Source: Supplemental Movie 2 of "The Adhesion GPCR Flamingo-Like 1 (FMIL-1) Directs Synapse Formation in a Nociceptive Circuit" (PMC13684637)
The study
The authors examine how PVD, a nociceptive (harm-sensing) neuron of the worm C. elegans, forms synapses with its partner interneurons in the ventral nerve cord. They compare control animals with mutants lacking fmil-1, which encodes an adhesion G protein-coupled receptor.

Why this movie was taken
It is the control recording for following PVD's presynaptic marker in a living larva. GFP::RAB-3 (green), driven by a ser2prom3 promoter, labels clusters of synaptic vesicles. The larva, about 34-36 h after egg laying when mounted (around the L2 to L3 stages), is immobilised with drugs on an agar pad. Spinning disk confocal, 40x objective; each frame is a maximum projection of a z-stack, one every 3 min for 8 h (161 frames). Single green panel; no printed clock, scale bar or labels. The paper notes punctate green gut autofluorescence in other images, so not every green spot need be the marker.

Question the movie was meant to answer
Where and when is GFP::RAB-3 signal seen in PVD in a control larva, and does its amount or distribution change during the recording?

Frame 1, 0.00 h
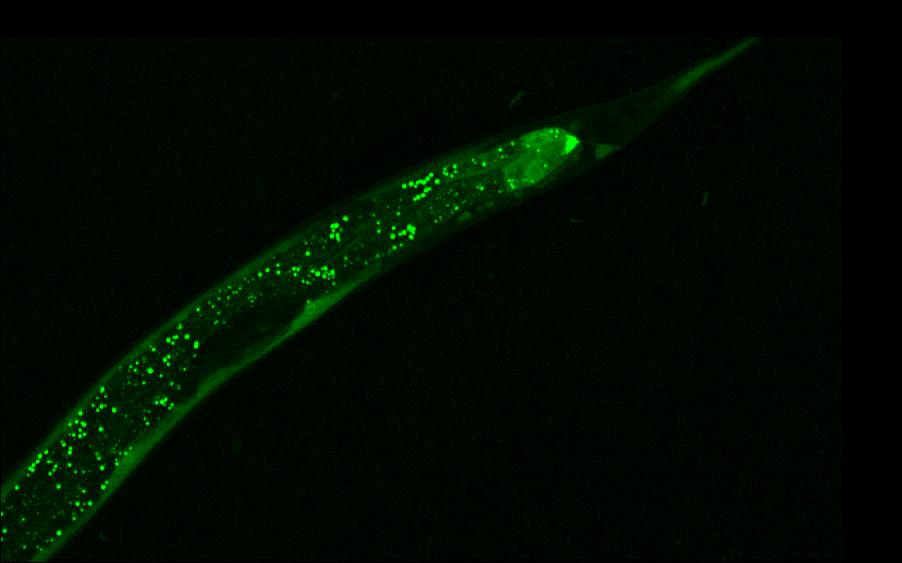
PVD is a pair of nociceptive neurons, one on each side of the worm, born after hatching during the L2. Each extends dendrites over the body wall and sends a single axon down to the ventral nerve cord, where it turns toward the head and, in other work, synapses onto the command interneurons AVA and PVC, which drive escape. RAB-3 is a small GTPase on synaptic vesicles, so once kinesin has carried vesicles from the soma and they have gathered at release sites, GFP::RAB-3 should appear as a row of puncta along that axon. The recording asks when and where that row forms in a larva with intact FMIL-1.

At the start, the larva shows no row of vesicle clusters that I can confidently assign to PVD. The round, bright granules fill the intestine rather than tracing the cord, and are most likely autofluorescent lysosome-related organelles. The hindmost gut cells also glow diffusely, perhaps from off-target promoter activity. The anus and tapering tail suggest that the lower flank is ventral; the dark pocket against it is probably the developing gonad. The smooth band along that flank lacks distinct puncta. PVD may therefore not yet have accumulated detectable presynaptic vesicles, although gut signal could mask faint ones.

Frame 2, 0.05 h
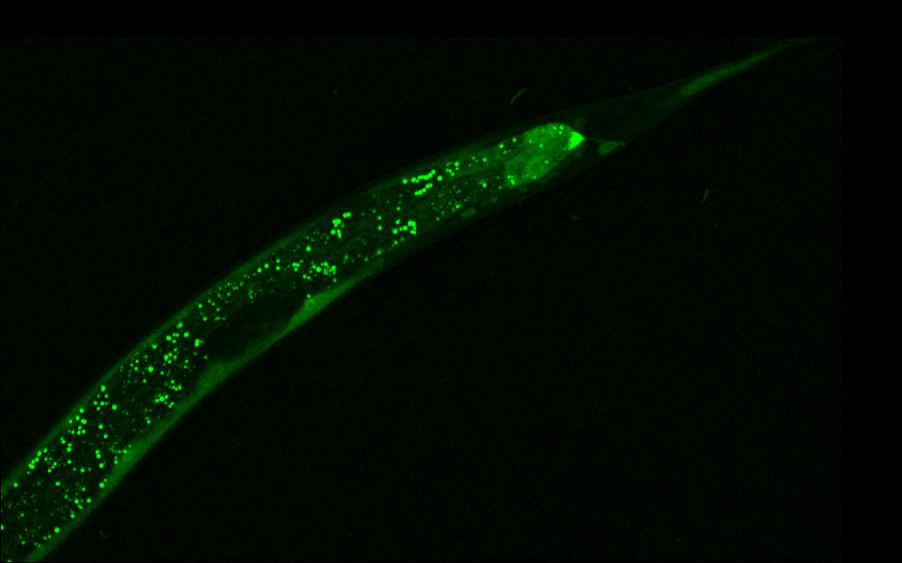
PVD's presynaptic side has not visibly changed in these three minutes, with still no row of GFP::RAB-3 puncta along the presumed ventral flank. That is unsurprising if clusters build up gradually, as PVD makes and transports vesicle protein over tens of minutes to hours, though a faint cluster could still be hidden by gut signal.

What did change is the larva's posture: the tail swings slightly and the hind body shifts with it, probably from residual muscle activity or settling on the pad as the drugs take hold. The large granules keep nearly the same groupings as the body moves, so they are carried along with the intestine. This fits organelles held within gut cells, although synaptic puncta in a fixed axon would also ride with the body; it is their spread through the gut, rather than their stability, that argues against PVD. The diffuse glow in the hindmost gut cells also persists.

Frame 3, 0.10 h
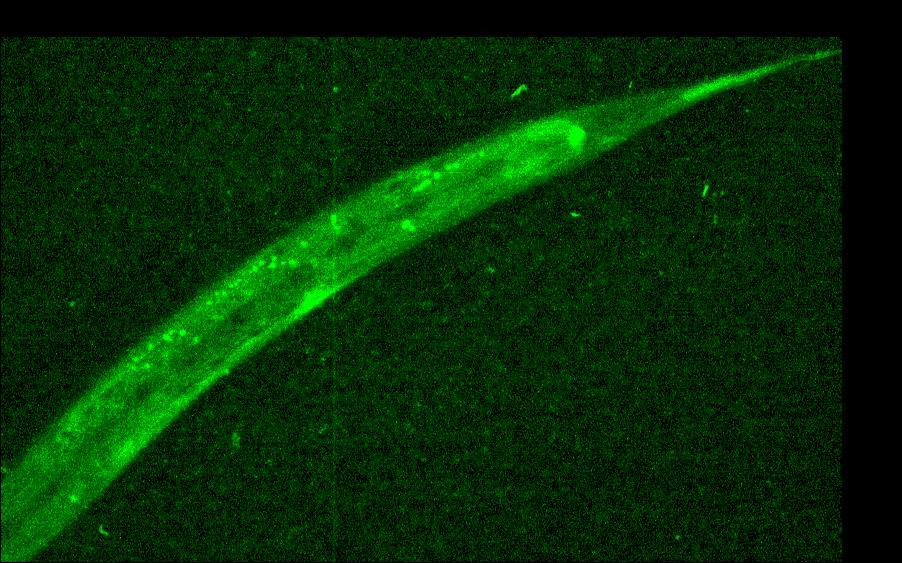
PVD's presynaptic side shows no convincing change, because this frame does not sample the larva in the same way as the last. The hindbody looks hazier, fewer gut granules stand out, and background noise rises even outside the animal. Three minutes is fast for gut cells to clear so many granules. A stack that captured less of the intestine, with weak signal then displayed at higher gain, explains this better, although some bleaching of autofluorescence is possible. The brightening along the body wall and tail therefore should not be read as new GFP::RAB-3.

The granules that remain lie mostly along the dorsal side of the gut, in groupings like those seen before. The presumed ventral flank is still a smooth band, with a bright swelling next to the gonad that was already present, and no row of vesicle clusters can be resolved. That absence is weak evidence here, since blur could hide small puncta. The tail has also shifted slightly, so the larva is probably still settling.

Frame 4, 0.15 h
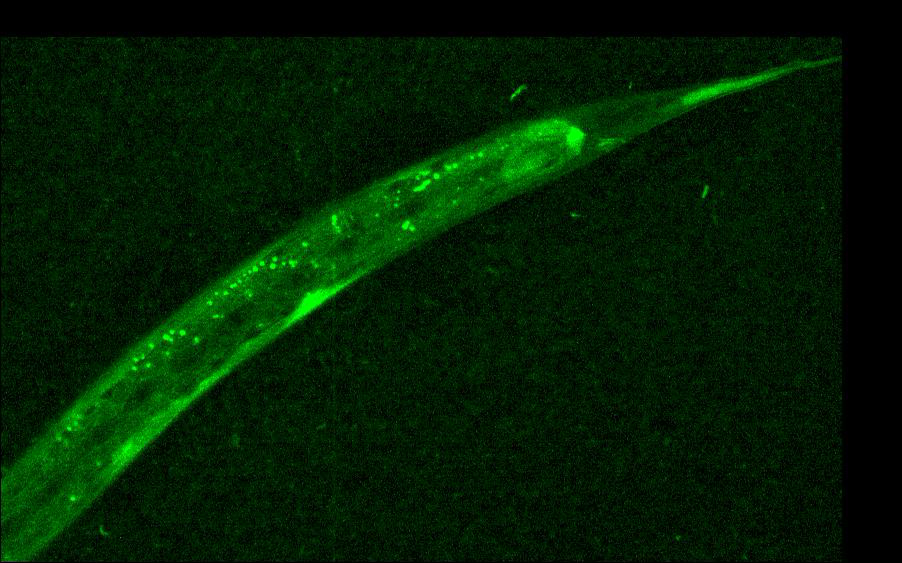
PVD still shows no row of vesicle clusters in the presumed ventral cord, and this clearer view makes that absence more informative than it was three minutes ago. The flank remains a smooth band, so if PVD's axon is already there, it probably carries too little clustered GFP::RAB-3 to resolve, although the band's own glow could hide weak puncta.

The gut granules stand out again in the same groupings, and the haze over the body wall and background has dropped. Organelles would not vanish and re-form in place, so this supports a passing change in focus or sampling and makes the bleaching I allowed for unlikely. The beaded line along the dorsal gut resembles synapses, but it breaks into irregular groups and bends inward, as expected of intestinal granules.

The swelling beside the gonad persists. It is far larger than a synaptic punctum and is probably a cell or tissue bulge, of uncertain identity.

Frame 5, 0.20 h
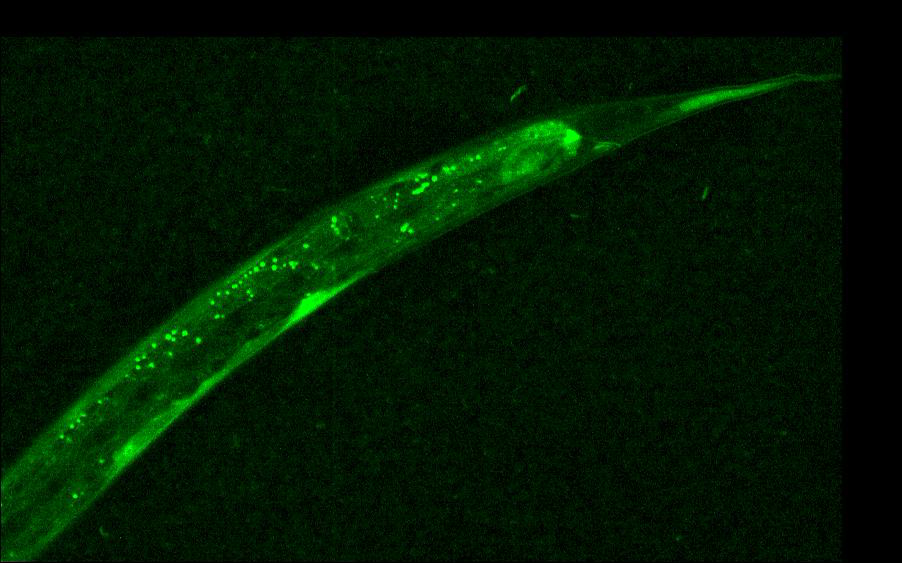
PVD still shows no row of vesicle clusters along the presumed ventral cord. The view is at least as sharp as the last, so poor focus alone is unlikely to explain the absence; the flank's glow could still hide weak puncta. The intestinal granules and the swelling beside the gonad keep their arrangement.

A faint ring with a dark centre is now clearer beside a granule cluster midway along the gut. It could be gut cytoplasm outlining a nucleus. It could also be PVD's cell body, which lies laterally in the posterior body, where newly made GFP::RAB-3 would surround the nucleus before export. One frame cannot separate these, and a slight change in focus could have revealed it, so I would not call it new expression.

The tail bends ventrally behind the anus while the trunk barely moves, suggesting residual local muscle activity or settling rather than whole-body drift.

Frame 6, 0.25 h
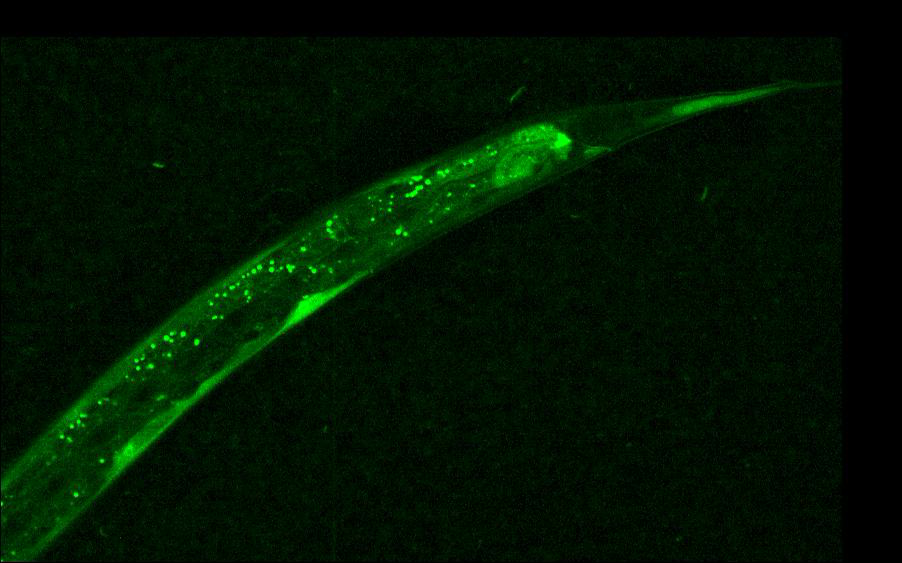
PVD's presynaptic side has not visibly changed. Less haze now surrounds the gut granules, yet the presumed ventral cord is still a smooth band without a resolvable row of GFP::RAB-3 puncta, so the marker is still either too sparse or too weak to separate from the flank's glow.

The larva's hind body has drawn slightly toward the head. The anus, the hindmost gut cells and the glowing tail tissue shift together, the midgut granules shift less, and the swelling beside the gonad stays put. Debris on the pad also stays in place, so the worm moved, not the stage. This graded shift suggests slight shortening, perhaps from residual body-wall muscle tone, since those muscles run lengthwise; a tilt out of the plane would look similar in a projection.

The ring midway along the gut is no clearer, so it gains no support as PVD's cell body. The hindmost gut cells show sharper internal outlines, probably better focus rather than new expression.

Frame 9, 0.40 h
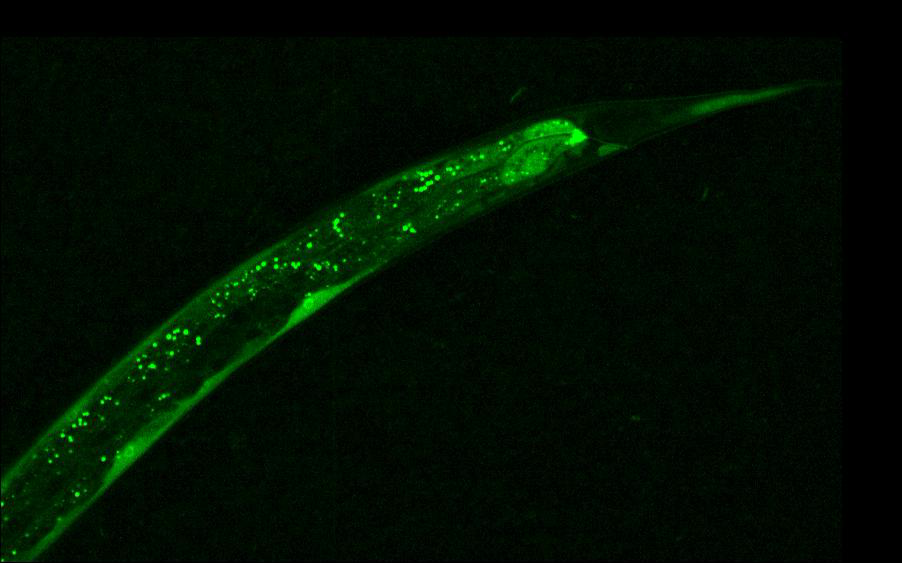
PVD's presynaptic side still shows no visible build-up, as no row of GFP::RAB-3 puncta emerges along the presumed ventral cord even though the gut is now sharper. A few fine dots lie just inside the flank behind the gonad, but they are scattered among gut granules and do not trace an axon.

The hind body extends tailward in small, steady steps, reversing the slight shortening of the last note. The hindmost gut cells move most, the midgut granules less, and the swelling beside the gonad hardly at all. Probably the lengthwise body-wall muscles are relaxing as the drugs act, although an untilting body could look similar.

The hindmost gut cells now frame a dark curved line leading to the rectum, probably the gut lumen. Better focus explains this more readily than a change in the cells. The swelling beside the gonad shows a rounded spot inside, perhaps a nucleus, which favours a cell body, possibly muscle or hypodermis, over a synaptic cluster.

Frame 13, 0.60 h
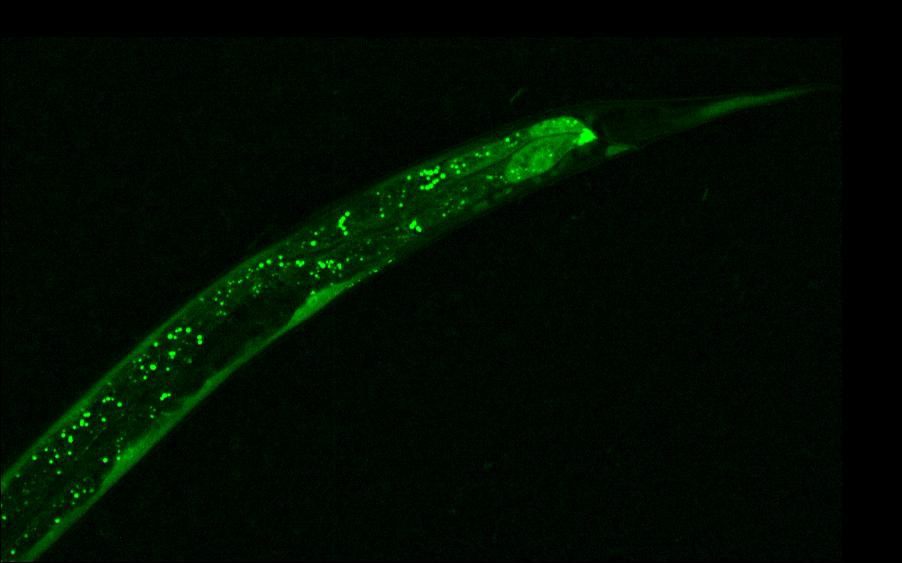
PVD may now be showing its first presynaptic vesicle clusters. A short line of small, slightly elongated puncta becomes visible along the presumed ventral flank, just behind the swelling beside the gonad. One or two specks are there by 0.50 h, and several are distinct by 0.60 h. They are finer than most gut granules and follow the body edge where the ventral cord should run, so they are the best candidates yet for GFP::RAB-3 in PVD's axon.

Vesicles gathering at release sites could produce this, but so could a changing view. Over the same interval the flank and swelling dim, the swelling's inner spot fades, and the gut lumen can be followed farther forward, which suggests that focus or body tilt is shifting and unmasking puncta already present. Their persistence and further brightening would favour real accumulation.

The hind body continues its slight tailward extension, carrying the gut granules in their existing groupings.

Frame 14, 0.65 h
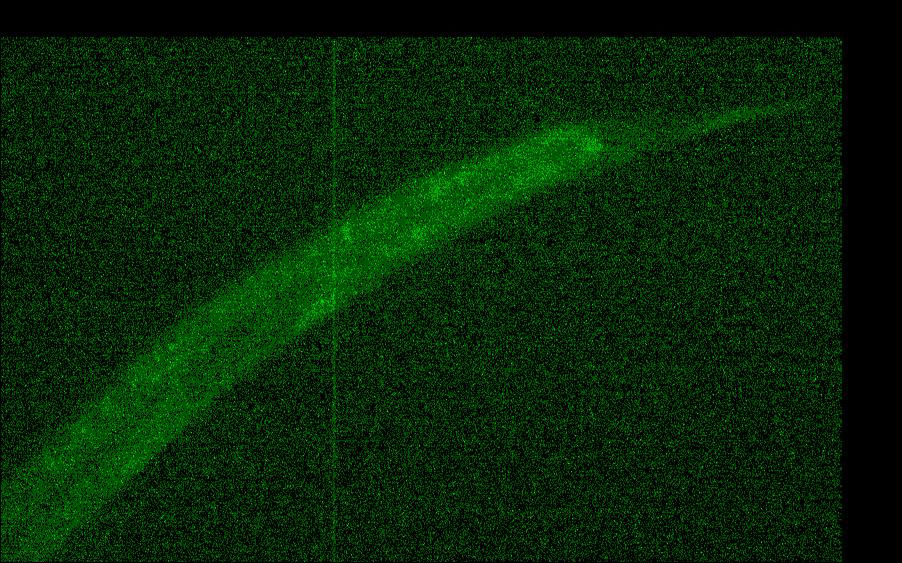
PVD's new candidate vesicle clusters can be neither confirmed nor ruled out here, because the larva is almost entirely out of focus and its weak signal is displayed at high gain, as the noise across the empty pad shows. The loss of the fine ventral puncta therefore says nothing about whether vesicles dispersed.

The gut gives a useful check. Its largest granule groups survive as blurred patches in the same order along the body, and the hindmost gut cells and the swelling beside the gonad are still faintly recognisable. The animal is thus intact and the intestine has not cleared its granules; only the sharpness was lost, more severely than at 0.10 h. The granule patches and hindgut sit slightly closer to the ventral side than before, so the larva may have shifted on the pad, perhaps also in depth, but the blur is too great to call this muscle activity.

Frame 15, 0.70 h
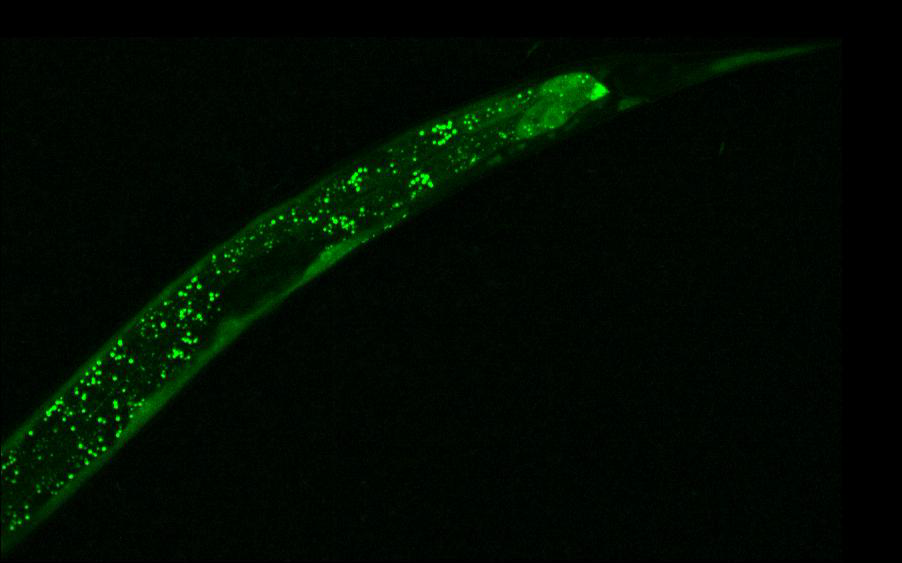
PVD's candidate vesicle clusters have persisted. With focus restored, a short line of small puncta again follows the presumed ventral cord just behind the swelling beside the gonad, where it was at 0.60 h. Release sites that keep their vesicles would look like this, and the recovery supports reading the 0.65 h loss as blur rather than vesicle dispersal. The puncta are still few and faint, with no clear spread along the cord, so they show persistence rather than growth. Small gut granules pressed against the body wall also remain possible.

The gut granules return in their familiar groupings, and the hindmost gut cells keep their diffuse glow. Gut, swelling and tail have all moved dorsally by a similar amount without an obvious change in body curvature. A local muscle contraction would bend or shorten the worm, so the whole sample or stage probably moved as focus was recovered. The shift I noted at 0.65 h was therefore probably not the larva's own movement either.

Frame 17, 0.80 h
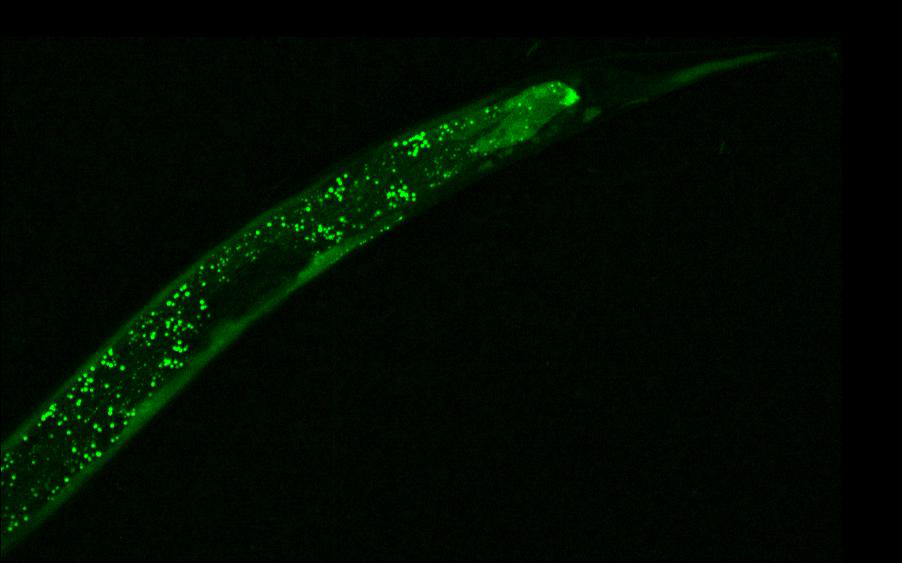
PVD's candidate vesicle clusters now look more like part of the ventral cord than gut granules, because the intestine slides past them. By 0.80 h, the neighbouring granule groups have moved clearly toward the head, while the fine ventral puncta have shifted only slightly, about as little as the swelling beside the gonad. This weakens the alternative I left open at 0.70 h, that they were gut granules pressed against the body wall. It fits GFP::RAB-3 held at release sites in an anchored axon, although it does not prove that the axon is PVD's. The row is clear but short, with no convincing gain in number or brightness.

Most of the movement falls between 0.75 and 0.80 h. The tail and hindmost gut move furthest and the anterior gut much less, while debris on the pad stays put, so the larva itself shortened. Posterior body-wall muscles probably contracted despite the drugs and pushed the gut forward, perhaps as in defecation, but three-minute sampling cannot show the cycle.

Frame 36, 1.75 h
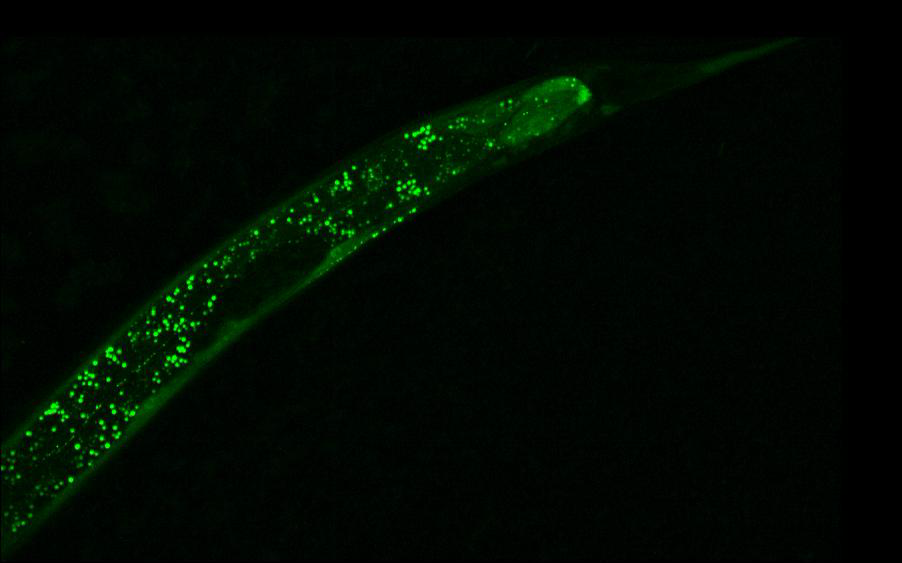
PVD is probably now accumulating synaptic vesicles along its axon. The row of GFP::RAB-3 puncta in the presumed ventral cord brightens gradually through the hour, its hindmost beads by roughly 30 to 90% relative to the gut granules, and by 1.75 h it is a regular string of beads that also runs forward along the outer edge of the swelling beside the gonad. The hindmost gut cells dim meanwhile, so a general rise in signal does not explain this. Sustained delivery of vesicles and their capture at release sites would. The slow rise strengthens the case for real growth that I could not make at 0.80 h, but the surrounding glow also falls, so some of the gain may be better focus or contrast.

A patch of fine dots, roughly ring-shaped, is clearer midway along the gut by 1.75 h. In the companion recording of PVD's membrane marker in the same larva, a cell body lights up at this spot during the hour and sends a process toward the head. The patch is therefore most likely PVD's soma, holding vesicle protein around its nucleus before export.

The hind body drifts back and forth slightly, ending farther tailward, which suggests that the earlier shortening has relaxed.

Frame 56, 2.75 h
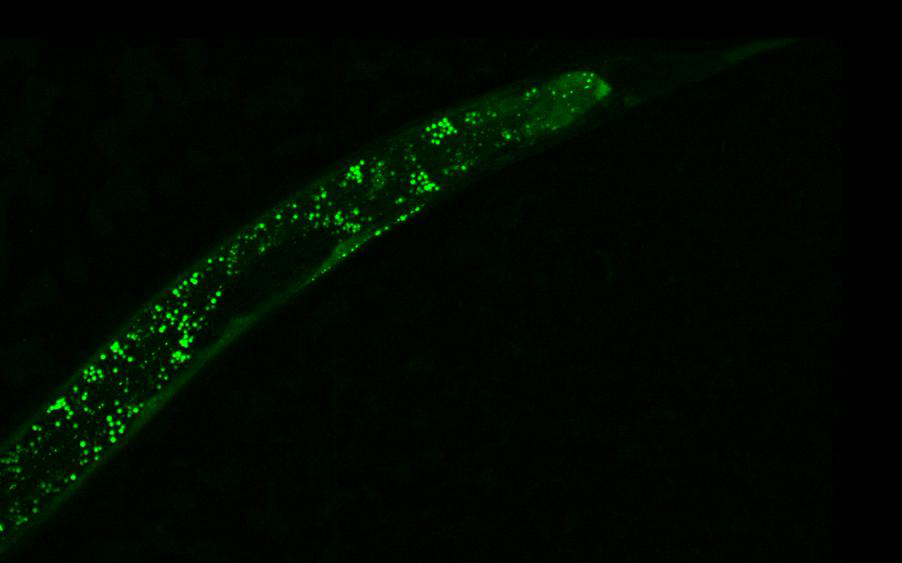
PVD keeps adding synaptic vesicles along its axon, mostly at release sites it already has but also a little farther forward. The GFP::RAB-3 beads along the ventral cord stand out more as the flank's glow falls, and those beside the swelling near the gonad brighten. By about 2.0 h a faint bead appears just ahead of the former front of the row; it persists and brightens slightly to 2.75 h. New vesicle capture would do this, though falling glow may also help unmask weak sites. In the companion recording of PVD's membrane marker in the same larva, an axon runs along this row by about 2.25 h, with its tip ahead of the front bead by 2.5 h. The row is therefore very probably PVD's.

The intestine slides tailward again, mostly before 2.25 h, probably as the larva lengthens slightly. The ventral beads move less than half as far. The ring of fine dots midway along the gut also lags behind the granule groups on either side of it, moving nearly as little as the beads, and it coincides with the soma in the membrane recording. It is thus most likely PVD's cell body, with vesicle protein around its nucleus.

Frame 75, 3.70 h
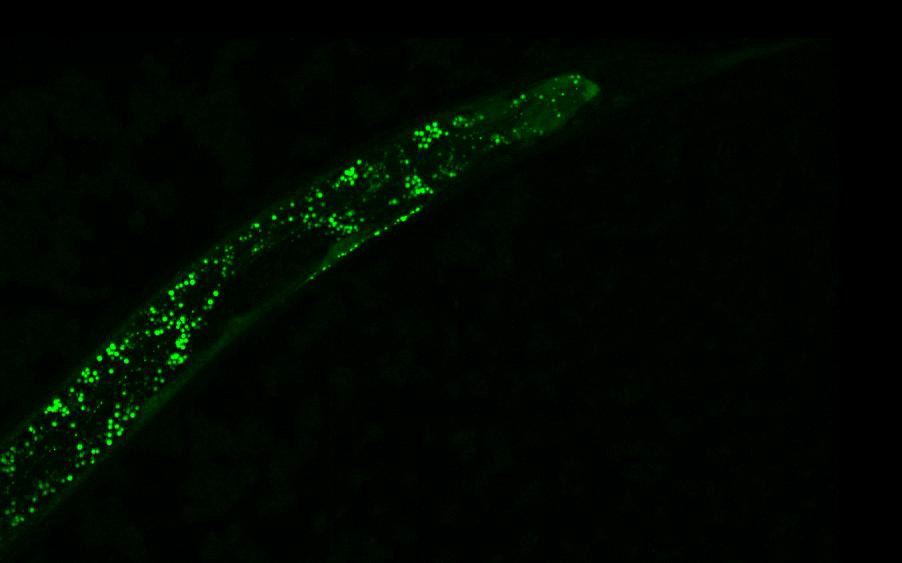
PVD is probably still loading vesicles onto release sites it already has. The GFP::RAB-3 beads beside and just ahead of the swelling near the gonad, faint specks at 2.75 h, brighten gradually until they approach those just behind, although the hindmost beads stay brightest. Both ends of the row stay almost where they were. In the companion recording of PVD's membrane marker in the same larva, the axon tip lies a little ahead of the front bead and also keeps its place, so this looks like weaker sites filling rather than the axon or synaptic zone lengthening. The swelling and hindmost gut cells dim meanwhile, which rules out a simple rise in gain but also lifts the beads' contrast.

Late in the interval, after 3.55 h, the hindmost gut and rear granule groups shift headward while the beads barely move, again separating an anchored axon from a sliding intestine.

A second patch of fine dots, farther back, becomes clearer and travels with the gut, so it is probably intestinal. The midgut ring differs: it keeps its place with the beads and overlies the membrane-labelled soma, which supports reading it as PVD's cell body.

